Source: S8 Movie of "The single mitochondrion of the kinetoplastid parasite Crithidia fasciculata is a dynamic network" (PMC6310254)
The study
C. fasciculata is a single-celled kinetoplastid parasite of mosquitoes. Each cell has a single mitochondrion, and all its mitochondrial DNA is gathered in one structure, the kinetoplast DNA (kDNA). The authors follow the shape of the mitochondrion through the cell cycle in fixed cells and in living swimming and adherent cells.

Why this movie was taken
It is part of the live imaging of adherent, non-motile cells (haptomonads). The cells express mitoGFP, a GFP targeted to the mitochondrial matrix (green). The kDNA, nucleus and cell outline are not labelled; according to the paper, the kDNA position can usually be recognised indirectly as a dark area ringed by a small loop of green signal. Single panel of maximum projections of confocal Z-stacks, with several slices left out for clarity. Cells were kept at 27°C. No clock or scale bar is visible in the two frames seen; the exact frame interval and microscope for this movie are not stated.

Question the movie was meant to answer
How do the mitochondrion and the region holding the kDNA behave over time in a living adherent cell?

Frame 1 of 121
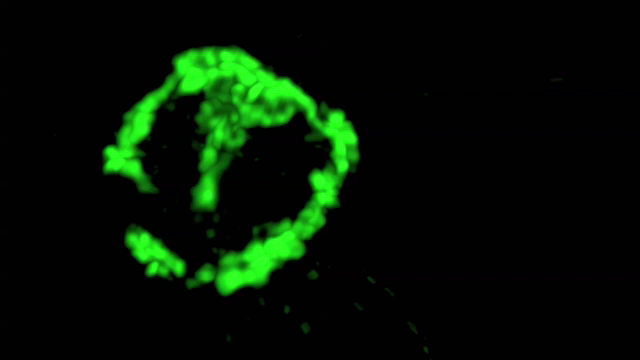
This adherent Crithidia cell keeps its single mitochondrion spread as a branched network around its periphery: mitoGFP, which fills the matrix, traces thick, knobbly tubules in a nearly closed ring around an unlabelled interior that probably holds the nucleus and most of the cytoplasm. In trypanosomatids the mitochondrion generally lies just beneath the cell surface and its microtubule corset, supplying ATP and metabolites throughout the cell. The kDNA, a network of interlocked DNA circles, sits in a specialised part of the matrix and is physically tied through the mitochondrial membranes to the flagellar basal body. Haptomonads attach by a modified flagellum, so these cells can be followed without swimming.

At one end of this cell the network is densest, and a branch runs inward from it. Beside that junction, small loops surround dim or dark pockets; one may mark the kDNA, but several look alike and the DNA is unlabelled. The ring has gaps, yet omitted optical slices could hide thin connections, so they do not prove that the mitochondrion is fragmented. One ring suggests one cell, although its cell-cycle stage is unclear. The movie will test whether tubules break, fuse and remodel while the kDNA region stays anchored, moves or divides.

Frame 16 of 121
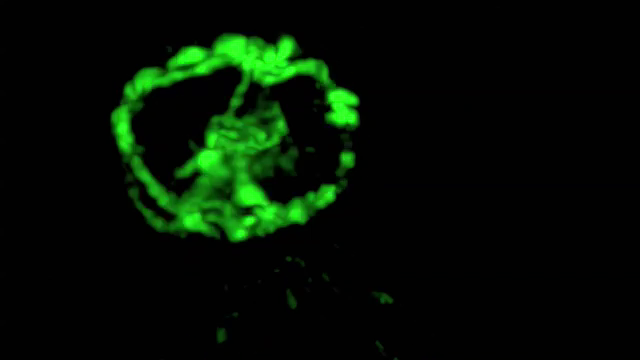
The mitochondrion is rearranging continuously while keeping its overall plan, a peripheral ring with an inner network. The inner branch, which first ended blindly in the cell interior, swings sideways, rounds into a basket, then links to a sheet of matrix spreading in from the opposite side. It now spans the cell, held to the originally dense end by only a thin strand. The wide gap in the ring has also closed, while the far flank has thinned into beads.

These new links probably reflect membrane fusion, and the beading could precede fission, but mitoGFP shows matrix position, not mixing. Cell tilting or omitted slices could hide or reveal connections. Tilting alone poorly explains an inner network shifting back and forth while the ring largely holds its place, so motor or cytoskeletal pulling is plausible.

The basket's dim centre at times resembles a kDNA loop, but it loses that shape, so the kDNA cannot be placed confidently. No division is visible.

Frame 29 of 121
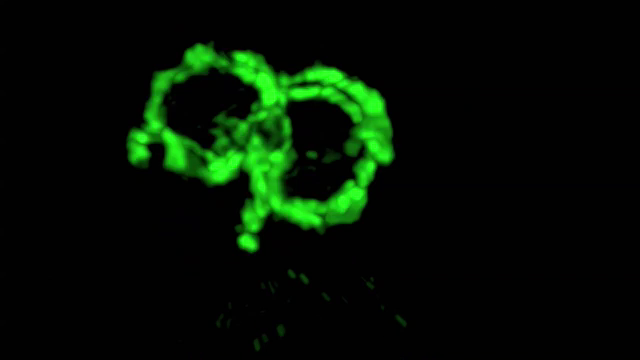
The cell has probably begun cytokinesis, and its mitochondrion is being partitioned while still joined. A notch appears at the originally dense end beside the inner strand and deepens. The opposite side then folds inward, turning one ring into two lobes that meet along a matrix-rich midline. Since the cell outline is unlabelled, a furrow is inferred from the network bending inward; folding or tilting of a single cell remains possible, but indentation from both sides favours division.

Remodelling continues meanwhile. The beaded flank opens, then recovers as a thick, continuous tubule, so the beading led to no lasting fission. A second cross-branch forms beside that flank and is then lost. The inner network I described as spanning the cell may partly have been early reorganisation for division.

A rounded basket with a dim centre now persists near the midline. It is a better kDNA candidate than before, but a second loop beside it is transient, so duplicated kDNA cannot be claimed.

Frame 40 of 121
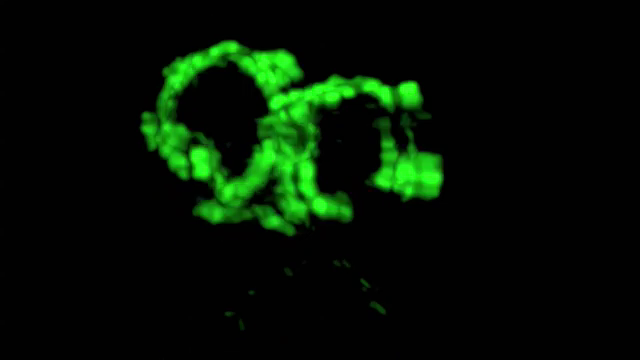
The mitochondrion keeps its two-lobed form while remodelling quickly, but the lobes do not separate and the matrix-rich midline does not narrow. The division reading is therefore no stronger. The notch on one side persists, while at the opposite cleft a short stalk of matrix broadens into branched tubules beneath both lobes. A bent or refolded single cell remains a real alternative.

In one lobe, the rim resolves into two parallel tubules that spread apart; its outer flank then opens, leaving bulbous matrix-filled ends linked by faint strands. The other lobe's rim opens too, but closes again. This suggests rapid sliding, branching and perhaps fission and fusion. Omitted slices could hide links, so the new gap is not proof of a break.

The dim-centred basket stays at the junction, though its outline is now blurred. One undivided basket on the midline does not argue against division. In T. brucei the kDNA segregates before cytokinesis (PMC5764417), but the timing of kinetoplast division varies among trypanosomatids (PMC3836779), and in another adherent Crithidia cell of this study the midline structure is still single after two lobes have formed. The basket therefore remains a kDNA candidate that has not yet split; paired loops appear only briefly.

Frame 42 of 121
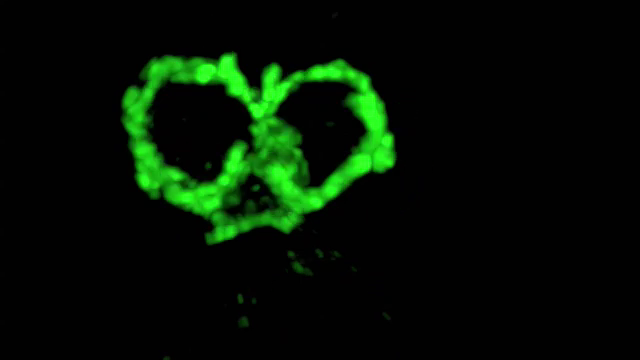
The mitochondrion recovers from its most broken appearance yet and now forms two similar-sized rings, still joined. The open lobe first loses its faint strands, leaving a thick piece of matrix with no visible link to the network; one frame later that flank is a continuous, thick tubule. Either the piece fused back quickly, or it stayed connected through omitted slices. Because both lobes also change shape and position at that step, cell tilting probably contributes, so I cannot count this as a complete fission-fusion cycle.

The near-symmetry and deeper notch modestly revive the division reading, though a folded single cell is still possible. The lobes remain bridged by a midline mesh and, across the opposite cleft, a tubule running beneath both. Meanwhile the other lobe's rim opens beside the midline, ending in a blunt tip.

The dim-centred basket has dissolved into this mesh, weakening it as a kDNA candidate; a small loop beside it lasted only briefly.

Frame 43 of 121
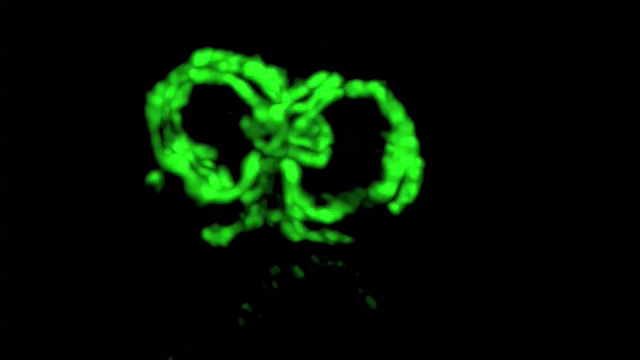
The mitochondrion now shows itself as bundles of slender tubules, still arranged in two joined rings. Nearly every rim that looked like one thick tube resolves into two or three parallel strands at once, including the lobe that had just closed. Sharper imaging or a different tilt explains so global a change better than simultaneous splitting, so my "thick, continuous tubule" was probably an unresolved bundle.

Some changes look more local. The second lobe's flank, continuous one frame ago, fades to a faint bridge on the side of the opposite cleft, and its rim now ends bluntly beside the midline, mirroring the other lobe's tip. The tubule beneath both lobes becomes two arms spreading from a weak centre. This symmetry fits partitioning, but the notched side and midline mesh still connect the lobes.

That mesh resolves into a ribbed basket and a smaller loop with a dark centre, so my report that the basket dissolved may reflect blur. They could be paired kDNA regions, but one frame cannot show that.

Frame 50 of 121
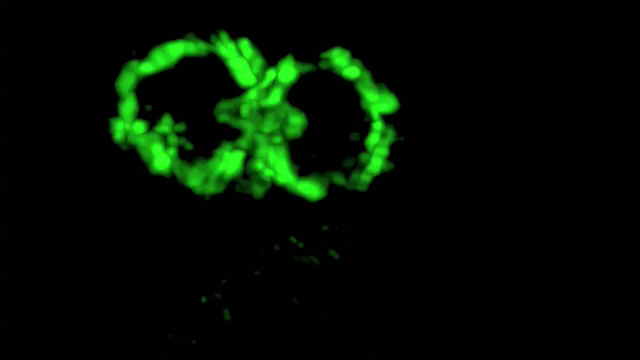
The mitochondrion keeps rearranging its tubules without completing a separation: two lobes remain joined by the same matrix-rich midline. The two arms beneath them, whose symmetry I took as fitting partitioning, soon form a continuous mesh, shrink to short stubs, then merge with the lobes' rims. That weakens the partitioning argument; retraction, fusion or tilting could explain it.

The rims remodel faster than the overall plan. One lobe's flank briefly forks into an inner and an outer tubule, then returns to a ring. The other opens at its base and stays open for about four frames before a dim tubule closes it, but now has a gap beside the notch. Such reversibility suggests sliding and perhaps fusion and fission, although omitted slices could hide links. The bundled strands again look like beaded, mostly single tubules, so their earlier clarity was probably partly optical.

A rounded loop reappears at the midline, then blurs into a mesh bulging toward both lobes. Its recurring position suggests a stable specialised region, but neither kDNA identity nor duplication is established.

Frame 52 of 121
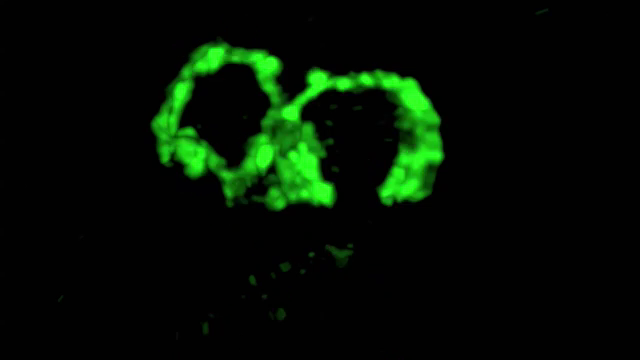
The mitochondrion closes one lobe completely and then opens it on another side, while the two lobes stay joined. The rim gap beside the notch disappears first, and a smooth tubule completes the same lobe's rim across its base. One frame later that basal tubule is gone, leaving a wide opening between two blunt ends, while the outer flank has thickened. Fission followed by retraction could do this, but the flank and midline stop at nearly the same level, so tilting the base out of the sampled slices is at least as likely.

The other lobe stays continuous as its ring becomes smaller. The notch deepens, and a single slender tubule now joins the opened lobe's rim to the midline. That fits partitioning modestly, but the broad mesh below it has not narrowed, so neither abscission nor organelle separation is shown.

A dim patch bordered by brighter matrix persists near the notch end of the midline, but does not resolve into a clear kDNA loop or pair.

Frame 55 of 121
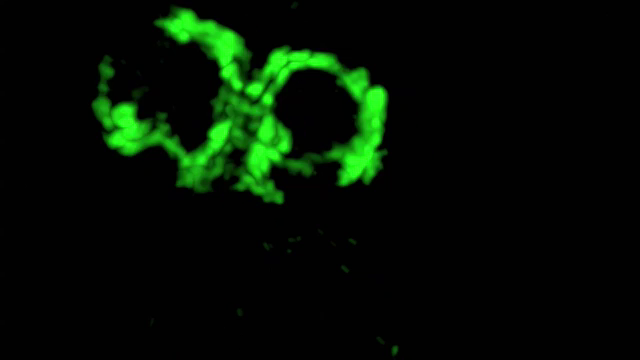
The mitochondrion opens and repairs its two lobes in turn while they stay joined at the midline. The lobe that had lost its base now breaks along its outer flank, leaving a clump of parallel tubules with no visible link to the network. Within a frame or so the flank is continuous again, and a faint tubule nearly restores the base. As this ring closes, the other lobe's outer flank frays into thin strands and opens widely.

Rapid fission and refusion could produce this, but one lobe opening as the other closes also suits a cell rocking through incompletely sampled slices. The basal tubule's return supports my suspicion that it had been missed rather than severed.

The midline sheet resolves into a ribbed mesh, briefly with a small dark-centred loop that does not persist, so it is not a secure kDNA marker. The mesh spreads, then narrows, and a cleft appears at its base opposite the notch. This fits partitioning modestly, but bridges remain.

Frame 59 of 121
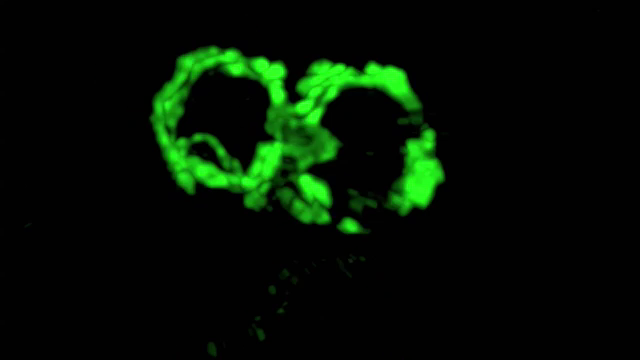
The mitochondrion keeps its two-lobed plan, while its rims switch between a few recurring arrangements rather than progressing toward separation. The lobe with the frayed flank closes to a small gap, reopens, then becomes a complete ring of slender parallel strands with a thin tubule arching inside. The other lobe loses its base and splits along its outer flank into separate-looking pieces, forms a full ring one frame later, and is now open again at both flank and base. In the last two steps one lobe opens as the other closes, and earlier layouts nearly return. That favours a cell rocking through incompletely sampled slices over repeated fission and refusion, although some local remodelling is likely.

The midline matrix repeatedly surrounds a dim pocket that bulges toward the opened lobe. A smaller dark-centred loop sits beside it only once, so this recurrence modestly strengthens the kDNA candidate but not duplication. The notch persists and the midline still bridges the lobes, so partitioning has not visibly advanced.

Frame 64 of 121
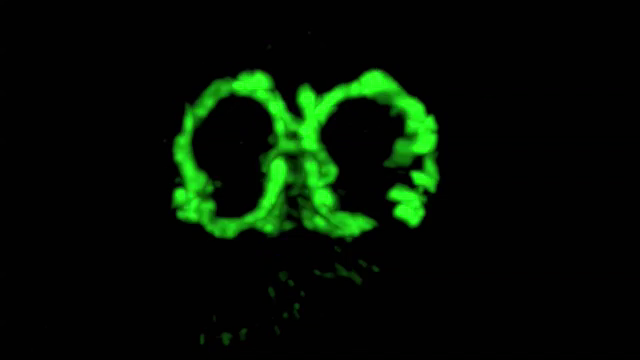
The mitochondrion now gives each lobe its own inner wall, the clearest sign yet of partitioning, though the lobes remain joined. The blurred midline resolves into two thick tubules flanking a dim mesh, and by the end a short bridge below the notch links them above a mostly dark gap. What I called one matrix-rich midline was probably two neighbouring rims with sparse mesh between. The tubule closing the mesh's base appears, fades, returns and fades again, so its latest loss is not proof of severing.

One lobe stays essentially closed while its inner arch shrinks to a small loop and merges with the rim, suggesting local remodelling. The other lobe's flank quickly becomes continuous, then breaks into blunt pieces, while its base stays open; missed slices could contribute.

The dim midline pocket shrinks to a small bulging loop on that lobe's inner wall. No matching loop is clear opposite, so segregated kDNA is not shown.

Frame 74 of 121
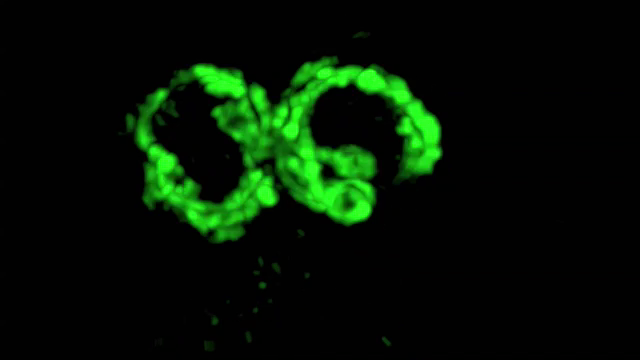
The dim-centred midline structure, the best kDNA candidate, now appears to split, giving each lobe its own. The sparse gap from my last note first refills with a broad mesh. Within it the structure, which had bulged mainly toward one lobe, repeatedly stretches across the waist as a wide dim pocket reaching both lobes. Two inner walls then reappear with a tubule beneath them, and a clear ring sits on one inner wall. By the end that lobe carries a dark-centred ring, displaced toward its base beside a second inward branch, while a dim-centred patch bulges from the opposite inner wall into the other lobe. A duplicated kDNA region drawn apart by its two basal bodies would look like this, but the DNA is unlabelled and the patch has been seen in only one frame.

The lobes are still bridged, so this apparent segregation precedes any separation of the networks. Their waist narrows to about a third of the lobes' height, its least so far, then broadens again as the lower bridge is lost, a cleft opens opposite the notch, and the lobes turn relative to each other. Two daughters pivoting on a remaining connection would look like this; tilting could contribute.

Meanwhile the unstable flank opens, nearly closes and reopens, which missed slices could also produce.

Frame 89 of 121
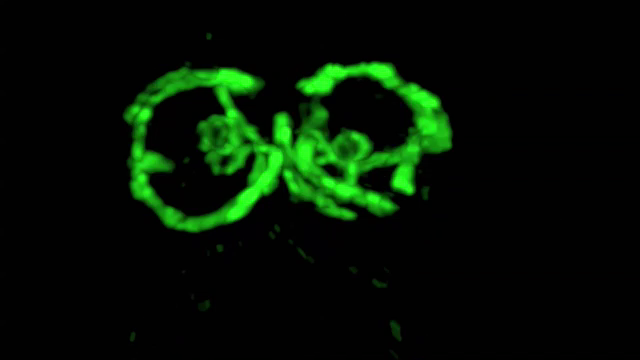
The mitochondrion has probably been partitioned into two daughter networks, the strongest division evidence so far, and each lobe holds a kDNA-like loop before the networks part. While the waist is still bridged, both lobes carry a dark-centred ring, each on a stalk or strand from its own inner wall. The waist then thins to sparse strands, and a dark gap opens along its full length between two rings and holds for three frames. If the loops mark kDNA, it segregated before the mitochondrion was cut, so each daughter received a copy; it probably moves with the basal bodies. The DNA remains unlabelled.

The inner walls later touch again, part and touch as they bend and open near the notch. Daughters pressed together or overlapping in projection explain this more easily than refusion. A bridge in omitted slices remains possible, and without a cell outline completed cytokinesis is not shown.

The loops shift and change shape throughout. One swings on a stalk and at times looks double or stacked; the other lies along a tubule crossing its lobe and briefly looks double-chambered. Each lobe usually carries at least one, but these changes make an exact count unsafe.

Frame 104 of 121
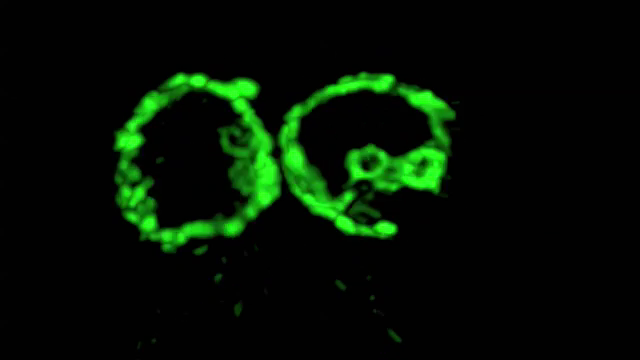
The two daughter networks each rebuild a peripheral ring, while their inner walls stay pressed together for most of this interval. A dark gap is clear at first. The inner walls that had bent open near the notch become continuous within a few frames, then meet near the midpoint and remain in contact, or overlap in projection, until a thin dim line reappears at the end. This contact leaves the partitioning reading standing but does not itself strengthen it, since a bridge would look similar. In its favour, each lobe flexes without dragging the other's rim, as expected of two cells that remain side by side after division. The unseen cell outline leaves this unproven.

Inside, matrix loops move and reshape much faster than the rims. One daughter's loop at times appears as two adjoining or stacked rings, swings inward on a short stalk, and collapses back to its inner wall as a faint loop and mesh. In the other, the loop vanishes, returns as a basket, then appears as two stacked rings and finally as two dark-centred rings joined by matrix, one near its outer flank. Extra rings in both daughters make the loop count unreliable: one ring may surround kDNA and another be a tubule curled or seen end-on. A new kDNA duplication is possible but unsupported without a DNA label.

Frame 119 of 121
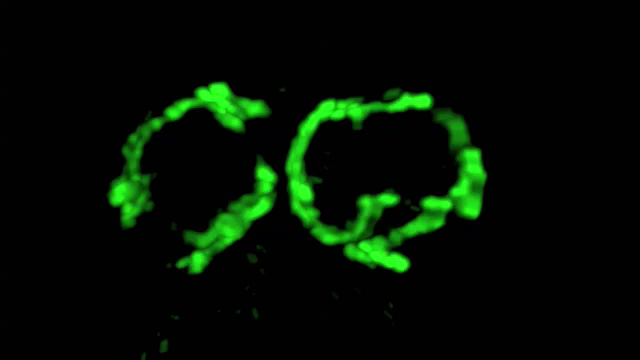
The two daughter networks finally draw apart, the longest separation so far and good support for completed mitochondrial partitioning. At first their inner walls press or overlap near the midpoint, parting and touching repeatedly; over the last five frames a dark gap stays open along their full length. The pair also lengthens end to end by about a tenth, partly because the outer flanks spread outward. Neither network is visibly drawn into the other during contact, so crowding of neighbours fits better than refusion. A faint bridge in omitted slices cannot be excluded.

In one daughter, two dark-centred rings recur as a stacked or linked pair, alternating with a single ring or compact basket, before only a bare, bent tubule is left. The pair's recurrence makes random flicker less likely, but tubules curling together would also do this, and new kDNA duplication so soon after division would be surprising. The other daughter's inner-wall loop also disappears. Since kDNA should not vanish, the loops probably left the sampled slices or lost their recognisable outline.

The first daughter's base is nearly closed by a tubule from its flank, while the other's ring breaks open beside the notch and at its base. Remodelling therefore continues after partitioning, but these gaps do not prove fission.

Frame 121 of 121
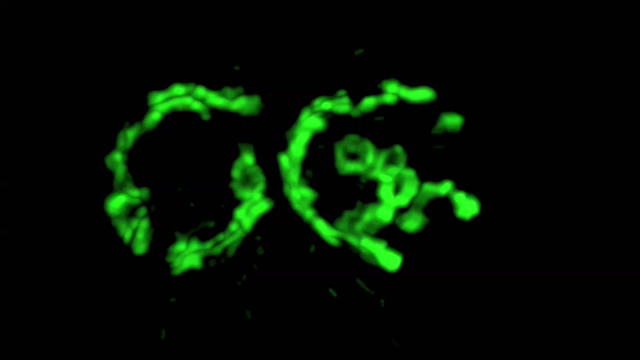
The two daughter networks end the movie still separated by a dark gap, so mitochondrial partitioning remains the best reading, although completed cytokinesis is unproven without a cell outline.

In one daughter, the inner loops that had vanished return within one frame as a blurred basket. They then resolve into a chain of three dark-centred rings, joined by matrix to the base. As they return, the outer flank fades and breaks, leaving an isolated piece. Gaining the interior while losing the rim suits a tilt or focal shift through incompletely sampled slices, and supports my guess that the loops had been missed. Some real tubule movement is likely too.

Three rings cannot all be assumed to mark kDNA: at least some are probably curled or branched tubules, so counting loops is unreliable here. The other daughter's inner wall again carries a dim-centred loop, roughly where its earlier one lay. A kDNA region in each daughter remains plausible, but needs a DNA label.

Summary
*Crithidia* has one mitochondrion, so a dividing cell must split that network and give each daughter a share along with its kDNA. MitoGFP first outlines a peripheral ring with an inward branch (frame 1); by frame 16 that branch has become a network spanning the cell. Indentations on opposite sides then fold the ring into two lobes (by frame 29), which form two joined rings by frame 42. For a long period the lobes stay bridged by a midline mesh while their rims open and close (frames 42-59), probably in part because a rocking cell moves tubules through omitted slices. Two inner walls appear by frame 64, then the mesh refills and a dim pocket stretches across the waist (frames 66-71). Each lobe carries its own dark-centred loop by frames 74-76, before a dark gap first parts the networks at frames 79-81. The networks touch again through most of frames 92-111 without visibly merging, then stay apart from frame 115 to the end, still remodelling. From frame 29 to the end the pair lengthens by about 40%. This is probably mitochondrial partitioning during division; cytokinesis itself is unseen. The frame interval is unknown, so durations and rates cannot be given.

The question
The movie answers much of it. For the mitochondrion, the answer is fairly clear: it is a dynamic network that keeps a peripheral layout, remodels throughout and probably divides into two (frames 1, 42, 79 and 115-121). Individual fission and fusion events are not established, because missed slices and tilting can mimic them.

For the kDNA region, the movie gives a probable order but no identity. One dim-centred basket recurs near the notch and midline (frames 19-59), spans the waist (frames 66-71), and is replaced by one loop in each lobe (frames 74-78) while the lobes are still bridged. That fits kDNA segregating after the lobes form but before the mitochondrion is cut. Another haptomonad in this study, whose movie was made to show kDNA division, also has one midline structure first and loops on both sides later, with its lobes still joined. Afterwards loops vanish, multiply and reach three in one daughter at frame 121, so they cannot be counted securely without a DNA label.

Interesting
1. The two-lobed layout (frame 29) precedes loop splitting (about frames 66-75), which precedes the gap (frame 79). Final mitochondrial scission may be a late step, held back until kDNA has segregated. Moderately sure of the order, unsure of any dependence. Test: complete Z-stacks with membrane and kDNA labels, photobleaching one lobe to time loss of matrix continuity, and depletion of the dynamin-like protein, the only mitochondrial fission protein identified in *T. brucei* as of 2017 (PMC5421789).

2. Extra dark-centred rings form in both daughters (frame 100 in one, frames 104 and 121 in the other). Some may be curled tubules unrelated to kDNA, making loops poor markers late on. Sure that loops exceed one; unsure of their structure. Test: a live kDNA or basal-body tag, then correlative electron tomography.

3. Rims sometimes resolve into parallel strands (frames 43 and 59), perhaps aligned along subpellicular microtubules, and adjacent networks touch without visible fusion (frames 82-114). Both readings are tentative. Test: super-resolution imaging with labelled microtubules and mild microtubule disruption; photoactivate matrix GFP in one daughter to look for transfer.

